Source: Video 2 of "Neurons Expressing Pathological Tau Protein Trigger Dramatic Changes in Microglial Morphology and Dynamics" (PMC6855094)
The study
The authors use a transgenic zebrafish model of tauopathy, in which neurons express the mutant human Tau protein hTau-P301L (mosaic expression, tagged by DsRed), together with a line that labels microglia, the resident macrophages of the brain, and film the microglia live by confocal microscopy.

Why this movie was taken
It is the tauopathy-model half of a pair; the other movie shows the same region in a wild-type Tg(ApoE-eGFP) fish. Here the fish is a living, anaesthetised, agarose-mounted 7 dpf Tg(ApoE-eGFP; HuC-hTau-P301L:DsRed) larva. Green is eGFP, marking microglia; the DsRed of the Tau-expressing neurons is not shown. Single panel, dorsal view of the optic tectum. One frame every 30 s, for about 15 min; the file has 34 frames. No clock or scale bar is visible in the frames checked.

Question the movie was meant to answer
What shape do the microglia have when Tau-expressing neurons are present, and how, if at all, do their processes and cell bodies behave over time?

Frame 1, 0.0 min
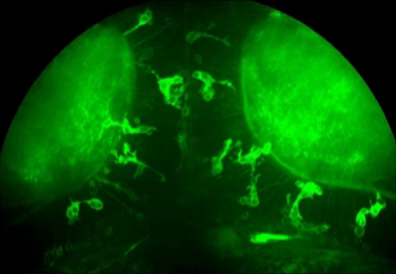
The microglia filmed here are the tectum's resident macrophages: they colonise the brain during the first days of life, sample their surroundings with motile processes, and engulf dying neurons. Between the two large, diffusely bright lobes, probably the tectal neuropils, lies the darker tissue where most tectal neurons are likely packed. Faint fibres running from the lobe margins through this tissue, and a few faint rings at their ends, are probably radial glia and their somata, so not all eGFP need be microglial. Some neurons, unseen here, express mutant human hTau-P301L, which can become hyperphosphorylated and stress or kill them. The experiment asks whether living beside such neurons changes microglial shape and movement.

At the start, roughly a dozen microglia occupy the tissue between the lobes and along their edges. Few look like finely branched surveying cells: most have thick, compact bodies with short, stout processes, and several send one or two arms ending in rounded swellings. Dark-centred rings within bright bodies and at arm tips are probably phagosomes, which wild-type tectal microglia also form at both places (PMC9674339). This stocky form fits a phagocytic state, but tectal microglia in healthy young fish are already ameboid and clear neuronal corpses (PMC8501082), so Tau cannot be held responsible without the wild-type movie. One frame cannot show motility.

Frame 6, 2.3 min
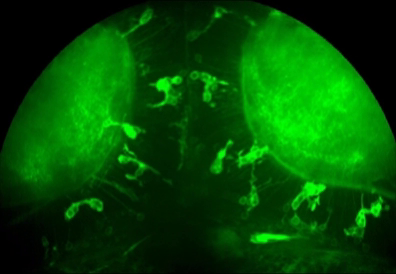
Most of the microglia are highly motile, rebuilding part of their shape within a minute or two while the fibres and lobe margins stay put, so this is not tissue drift. A few, such as the compact ringed cell and the rod-shaped cell behind and medial to one lobe, barely change. The large cell just beside the midline opens from a compact, vacuole-filled mass: a bulge at 0.5 min becomes a stout arm by 0.9 min, then thins, while its opposite corner rounds into a ring-tipped knob. A cell at the lobe edge does the reverse, shortening its midline-directed arm until its cytoplasm gathers in a dense bulb. The most anterior cell near the midline grows a new branch, loses its old arm and shifts much of its bright content into the branch, while its ringed base stays near the midline, so cell content can move without the whole cell leaving.

Actin-driven protrusion and actomyosin contraction probably power these changes; in wild-type tectum the thicker branches also contain microtubules (PMC9674339). Most cells keep few, thick arms and remain near their starting places, consistent with local searching by phagocytic cells. No new engulfment is clear, and Tau's contribution still needs the wild-type comparison.

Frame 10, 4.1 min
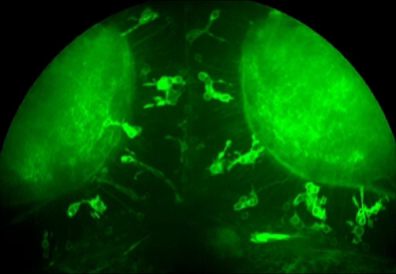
The microglia keep their cell centres mobile as well as their arms: they extend a process, enlarge it and move cytoplasm into it. The cell at the posterior edge of one lobe shows this best. Its ragged side process lengthens by 2.7 min and thickens by 3.2 min, and by 4.1 min it holds much of the bright cytoplasm and a dark-centred vacuole, leaving a smaller knob at the lobe. This suggests that a cell can travel along its own process, probably by contraction behind an actin-rich front. The vacuole may have been carried there, so a new meal is not shown.

Nearer the midline, a thin beaded strand joining two cell bodies fragments at 3.2 min, is broken by 3.6 min, and its ends withdraw. The bodies then extend elsewhere, the upper toward a neighbour, the lower through ring-bearing lobes. Failed contact, late division or one cell splitting its shape are all possible. Across the midline, another microglia loses side branches while lengthening a single long arm, so branching is being redistributed rather than simply lost.

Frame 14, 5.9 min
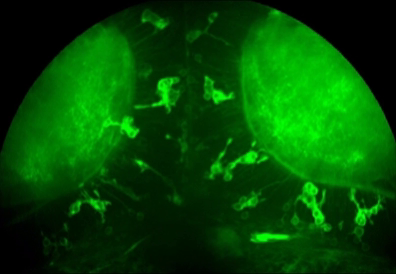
The microglia now give the first good view of how a ring-tipped arm can form. The cell against the lobe margin, across the midline from the large vacuolated one, extends a thin arm that curls into a hook by 5.0 min, then rounds up by 5.5 min and holds a dark-centred ring by 5.9 min. This sequence fits a phagocytic cup closing, probably by actin growing around a target. The target carries no visible label, so a dying neuron, Tau-bearing or not, is a guess, and a folded tip or fluid uptake remains possible.

Elsewhere, whole-cell travel continues. The most anterior microglia on the other side grows a midline-directed front by 4.5 min, then withdraws its long lobe-directed arm by 5.9 min. The long bipolar cell pulls in its lobe-side end and follows its own process. The large cell drops its upper side arm, lengthens a single lower arm and drains its dense body into the stalk, so extension and retraction remain coupled.

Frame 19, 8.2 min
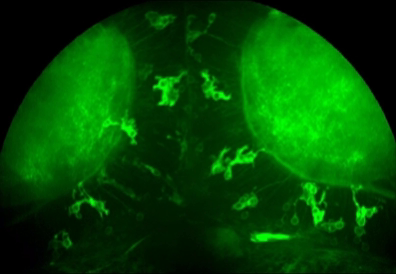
The microglia reverse direction quickly, so a long arm does not always commit the cell to travel. The large vacuolated cell beside the midline holds its lobe-directed arm until 6.8 min, then withdraws it within about a minute. Meanwhile its opposite, anterior end extends toward the midline and, by 8.2 min, it sprouts short branches on the lobe side, while its vacuolated body stays in place. Probably actomyosin contraction recovers membrane and cytoplasm while actin assembly builds new fronts.

The faint bipolar cell keeps going: its bright body slides along its own strand, which thins and becomes beaded. The body does not travel intact, for it loses over half its signal between 5.9 and 8.2 min, so its content is probably draining ahead along the strand or slipping out of focus. Behind the lobe, another microglia's ring-tipped extension lengthens from 6.4 min and carries a second clear ring by 7.3 min. This may be another phagocytic cup, or a vacuole moved outward.

Two neighbours near the lobe replace a dense bulb and a thin arm with stubby branches and come close together; actual contact is unresolved.

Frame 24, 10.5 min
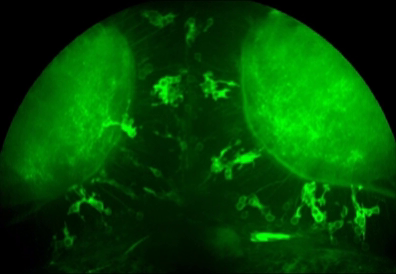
The microglia are still building and abandoning arms within a minute or two, and one gives a clearer view of a ring-tipped arm forming. The compact cell midway between the midline and the posterior lobe edge sends out a ragged process by 9.1 min, a faint ring appears at its end by 9.5 min, and by 10.5 min a thicker stalk joins them. No labelled ring sat there before the arm arrived, which favours a phagocytic cup over a vacuole carried outward, though the target is unlabelled and no cargo comes back.

The bipolar cell stops committing to its path. Its moving body shrinks to a small bead on the strand, while a new bright segment appears to one side by 9.5 min and by 10.5 min is joined to the strand's far end, so the cell is probably turning.

Behind the lobe, an older ring on a thin stalk stays put while bright cytoplasm pushes out to it, so that cell is probably reinforcing a contact. The most anterior midline cell withdraws its strand and gathers its body. The large vacuolated cell becomes a short-fringed mass whose midline arm thins but stays, while its neighbour across the midline extends a thin arm toward the lobe, so searching is not synchronised.

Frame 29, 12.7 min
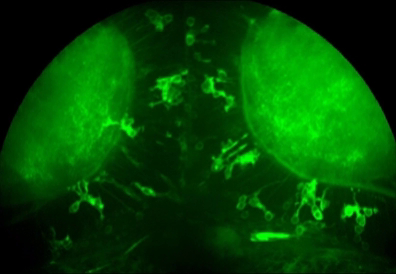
The microglia now show both whole-cell travel and arms that stay anchored. The bipolar cell turns: its old body shrinks to a bead that is gone by 12.7 min, while the new process from its far end fills with bright cytoplasm and points back toward the lobe. The link between the two limbs at the far end suggests one cell reversing course, though a second cell rising into focus is possible.

Behind the opposite lobe, a faint microglia stretches into a low strand toward the midline by 11.4 min, carries its cytoplasm along it, and by 12.7 min has a ring-bearing front well medial of its starting place, its old outer end gone. Its outermost neighbour's long arm to the lobe margin thins within a minute and cytoplasm collects in a dense bulb, probably by actomyosin contraction.

Between them, a third cell keeps both ring-tipped arms in place while their stalks thicken and thin again. One ring has sat there since 1.4 min, whether or not the cell fed it, so it is a held or merely touched object rather than part of the flow.

Near the lobe's medial edge, several thin processes extend side by side, parallel to the faint fibres, perhaps using them as tracks. The neighbour across the midline from the large vacuolated cell swaps its lobe-directed arm for a posterior one.

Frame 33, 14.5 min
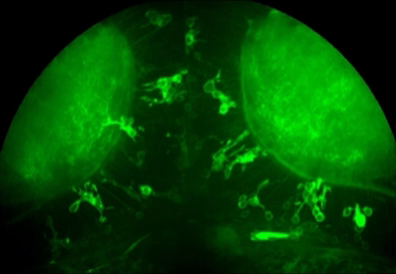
The microglia keep shunting cytoplasm between arms while ring-tipped ends stay put. The outermost cell behind the lobe empties the dense bulb it had just gathered: its posterior arm brightens by 13.2 min and holds most of the cytoplasm by 14.5 min, leaving a hollow ring where the bulb was. Bright cytoplasm may have masked that vacuole, so a ring coming into view need not be a fresh meal. The faint traveller next to it throws a thin strand back toward this bulb at 13.2 to 13.6 min, and the strand breaks by 14.1 min.

Across the midline from the large vacuolated cell, the neighbour's posterior arm gains a dark-centred ring by 13.6 min, then thickens and branches around it, which fits a cup being reinforced. A beaded strand links its anterior side to the most anterior midline cell at 13.6 min and largely disappears by 14.1 min. Two such brief bridges suggest that neighbours probe each other, but contact is unproven.

Medially behind the lobe, a cell grows a stout lobe-directed arm while keeping its rings. The bipolar cell gathers into a compact ball on its new limb, still tied to its former far end by a thin strand. Activity persists, but attributing it to Tau needs the wild-type movie.

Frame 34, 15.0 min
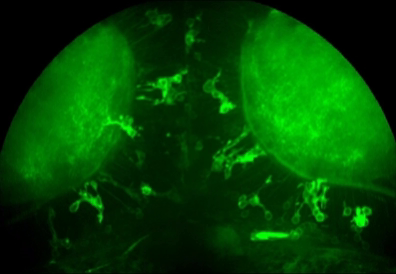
The microglia are still remodelling in the last half-minute, and the cell medially behind the lobe shows how briefly an arm stays filled. Its stout lobe-directed arm collapses to a thread with a small bright tip, while its rings on the other side barely move. Cytoplasm has probably drained from the shaft while the tip stays adhered, so thinning precedes any loss of contact. The outermost cell shortens its pointed anterior arm and bristles with short protrusions around a dense body, between the same two rings, as if restarting its search in several directions.

Elsewhere, the large vacuolated cell lengthens lobe-directed strands, and the most anterior midline cell sprouts fine side branches.

Over the 15 minutes, these microglia are mostly stocky, vacuole-rich cells with few, fast-changing arms, and some move their bodies. The paired wild-type fish also has stout, ring-bearing microglia, but they carry more branches and largely hold their shape and place over a similar time. Faster remodelling beside Tau-expressing neurons therefore fits this pair, but one fish of each kind is not proof, and engulfment of Tau-bearing neurons is not shown without the DsRed channel.

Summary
Microglia patrol and clean the developing tectum by pushing out processes, testing targets, engulfing debris and sometimes moving their bodies, probably through actin assembly and actomyosin contraction. Here roughly a dozen cells are mostly stocky and vacuole-rich from the start, with few, thick arms. Most rebuild these arms within a minute or two while the fibres and lobe margins stay still. Cytoplasm moves from arm to arm: the posterior lobe-edge cell fills a new side process by 4.1 min, and the large midline cell holds a lobe-directed arm until 6.8 min, then withdraws it by 7.7 min. Ring-tipped arms form at about 5.9 and 10.5 min, resembling phagocytic cups around unlabelled targets. Some cells relocate: the bipolar cell drains along its process from 4.1 to 10.5 min, then probably turns, filling a new limb that rounds up by 14.5 min, and a faint cell behind the opposite lobe moves medially by 12.7 min. Others stay near their starting places. Activity persists to the end, with no clear change in overall state.

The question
In this fish, microglia are mainly compact or stout, with few thick, often ring-tipped processes rather than fine branching (0.0, 8.2 and 15.0 min). Their processes extend, retract and swap cytoplasm within minutes. Several cell bodies also move, most clearly the bipolar cell and the faint cell behind the opposite lobe, while others remain anchored. The paired wild-type movie, also taken every 30 s, shows stout but more branched cells that largely stay in place. The microglial footprint overlaps itself (shared over combined area) by about 0.74 after one frame and 0.44 after ten in this fish, against 0.91 and 0.78 in wild type. Remodelling is therefore faster here, and body movement commoner. With one fish each, and a brighter, sharper wild-type recording, this supports a Tau effect but does not prove one. There is no scale bar to give speeds. The shapes suggest a phagocytic state, but wild-type tectal microglia are also ameboid and phagocytic (PMC8501082).

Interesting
First, a ring formed at about 9.5 min, behind the lobe, stays fixed from 11.4 to 15.0 min while another arm of the same cell fills and thins to a thread. In wild-type larvae, phagosomes formed at branch tips are carried to the body, and about 40% of cups abort (PMC9674339). This ring does neither in view. Other faint rings are fixed throughout, as in the wild-type movie, and may be glial somata. Image DsRed, an apoptosis reporter and a lysosomal dye together.

Second, one cell keeps an arm in the neuropil-like lobe in every frame while its opposite side remodels. This could mark a stable contact with neurites or a vessel. I am fairly sure of the persistence, not the partner; label synapses and endothelium, and ablate the contact.

Third, thin processes beside one lobe lie side by side, parallel to faint fibres (12.7 and 15.0 min), and many wild-type microglia look aligned with such fibres too. Radial glia may guide them, though packed tissue could simply channel growth. Confidence is moderate; label radial glia separately, ablate some and measure process direction.

